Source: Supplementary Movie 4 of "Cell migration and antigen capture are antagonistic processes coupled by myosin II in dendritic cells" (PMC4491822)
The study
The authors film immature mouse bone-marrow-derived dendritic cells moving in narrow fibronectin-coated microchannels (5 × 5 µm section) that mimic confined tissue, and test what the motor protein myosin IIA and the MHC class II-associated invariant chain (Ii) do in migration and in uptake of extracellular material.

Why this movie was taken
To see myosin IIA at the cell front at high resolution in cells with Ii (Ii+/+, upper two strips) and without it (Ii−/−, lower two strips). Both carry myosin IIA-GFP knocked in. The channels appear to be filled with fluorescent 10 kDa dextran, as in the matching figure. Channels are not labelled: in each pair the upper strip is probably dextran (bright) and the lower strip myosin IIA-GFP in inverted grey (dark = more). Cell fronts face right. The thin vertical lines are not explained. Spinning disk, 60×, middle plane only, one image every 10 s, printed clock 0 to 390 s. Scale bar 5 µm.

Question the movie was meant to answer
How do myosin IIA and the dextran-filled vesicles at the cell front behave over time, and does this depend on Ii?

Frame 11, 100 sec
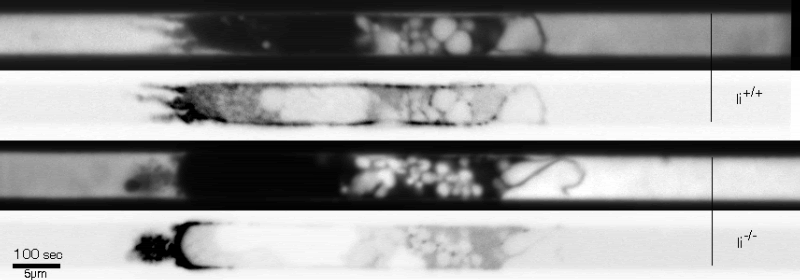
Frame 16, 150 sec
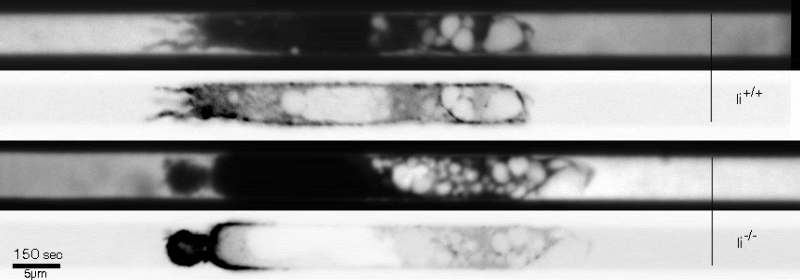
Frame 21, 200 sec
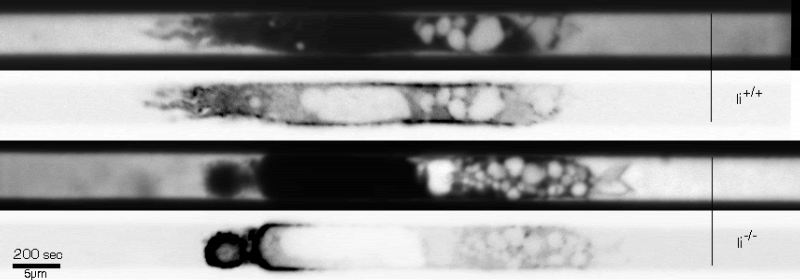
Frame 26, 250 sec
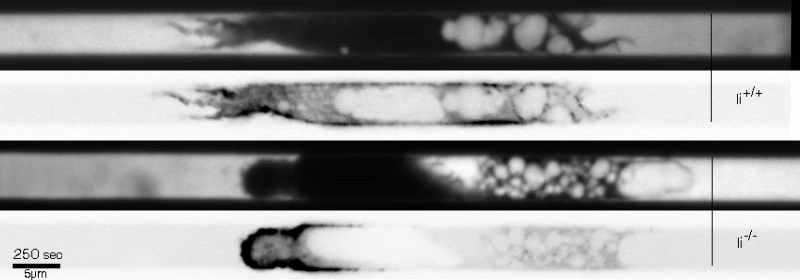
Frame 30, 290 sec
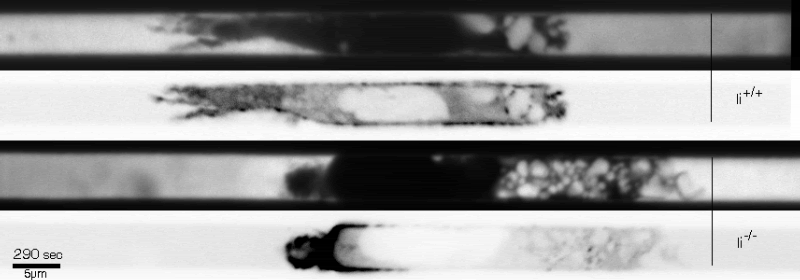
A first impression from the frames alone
Dextran remnants stay fixed to the channel while the nucleus slides past. Seen: after the first merged compartment vanishes, faint spots remain by the wall at about the same channel position at 100-130 s as the cell advances. After the second, spots along that wall at 270-300 s also stay nearly fixed while the nuclear region moves forward. Inference: these may be fluid trapped between membrane and wall after vesicles opened, which would support exocytosis better than shrinkage inside the cell. They could instead be intracellular vesicles wedged beside the nucleus and held by friction.

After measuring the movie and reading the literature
Nucleus slides past dextran left at wall
In one crawling dendritic cell lacking Ii, each of three collapses of a large dye-filled compartment left small dye remnants at the channel wall that stayed put while the nucleus region moved past, but the movie cannot tell whether that dye was outside the cell or still inside vesicles.

What cannot be settled here comes first: the main movie has no membrane marker, no quencher and one focal plane, so whether the dextran left at the wall is inside or outside the cell is untested.

What is seen is firm but small. In the single Ii-/- cell a large dextran compartment ahead of the nucleus collapses three times, and all three times some dextran is left near a wall. These residues keep nearly the same channel position while the cell advances. The clearest, U2, stays within about 0.4 µm for 30 s as the rear of the cell moves 4.0 µm. Drift and channel dirt are excluded. It is not universal: one tracked spot moved with the front, and during U3 the front itself moved only 3.5 px per frame.

Standing still is not evidence of fluid outside the cell. Intact vesicles in the same frames are almost as still, and the paper reports static macropinosomes in Ii-/- cells. The nucleus advances into a nearly stationary front.

What the residues are is mixed evidence. For trapped fluid: five of six residues fade, and the third collapse leaves a long film that thins in place, resembling a lens in the Ii+/+ cell that dents the myosin cortex. U2 also emerges from the tail of a thinning wedge. For vesicles: U2 is compact, steady and then gone, and in Movie 3 one droplet behaves the same way. That droplet was a separate vesicle beforehand, has an MHC II-GFP rim that bleed-through does not explain, and its surface vanishes from the authors' 3D rendering. I therefore lowered my first estimate for vesicles and favour a mixture: films outside, some compact droplets inside, neither above about even odds.

The paper already reports release in front of the nucleus, and Fig. 4c seems to show the Movie 3 droplet within the nucleus outline without comment. What remains as new in the parts I read is the overtaking itself, counted in one Ii-/- cell and one cell of Movie 3, with abrupt loss beside the nucleus in two events. No comparison between genotypes is possible from these counts. A membrane dye in 3D with an impermeant quencher would decide.

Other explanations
(1) All residues are extracellular fluid trapped at the wall (first reader's preferred inference), about 0.35. For: five of six fade; films thin in place; the compartments reached medium-like brightness, 239-254 against about 246-254, though the display is near saturation. Against: being stationary is not diagnostic; the Movie 3 droplet has a membrane rim; U2 is compact and steady.
(2) All are intracellular vesicles held by friction, about 0.2. For: Movie 3. Against: film shapes and gradual thinning.
(3) A mixture, as above, about 0.35.
(4) Residual blur or loss of focus, about 0.1; plausible for U1. For U2 defocus is not excluded; in Movie 3 the authors' 3D surface disappears too.
(5) Channel dirt: excluded; U1, L1 and U2 positions read about 5-6 grey levels afterwards.
(6) Endolysosomes carried with the cell: small dots of the Ii+/+ cell travel with its body in the kymograph, unlike these.

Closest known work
PMC4491822 (source paper, opened in passages and figures): same cell type and movies; release in front of the nucleus, static macropinosomes in Ii-/- cells. Left as new: dextran remaining at the wall after collapse and being overtaken by the nucleus.
PMC9630563 (opened in passages): review of macropinosome resolution in immune cells; describes resolution at the cell front and cites Moreau et al. 2019 on hydraulic resistance in dendritic cells. Moreau 2019 did not come up in my searches and was not opened; it is a lead.
PMC10401043 and PMC6474329: only openings seen in search; related protein or setting.

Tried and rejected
My first draft gave 0.7 to intracellular vesicles for all spots; counting all residues and viewing frames 36-40 went against it and I lowered it.
Stage drift and dirt: rejected. Green bleed-through as cause of the Movie 3 rim: rejected.
Rising dextran brightness behind the Ii-/- cell (about 150 to 250) as fluid discharged rearward: rejected, since each channel position keeps its brightness once uncovered, as a fixed illumination profile gives.
Fixed-threshold nucleus segmentation failed, replaced in a check. First lens measurement used wrong rows, redone in a check. Spot finder for Movie 3 after frame 14 latched onto the wrong front; the manual track in a check is used. The Ii+/+ tracker picked up many wall-edge detections, so it is not used as a negative control.

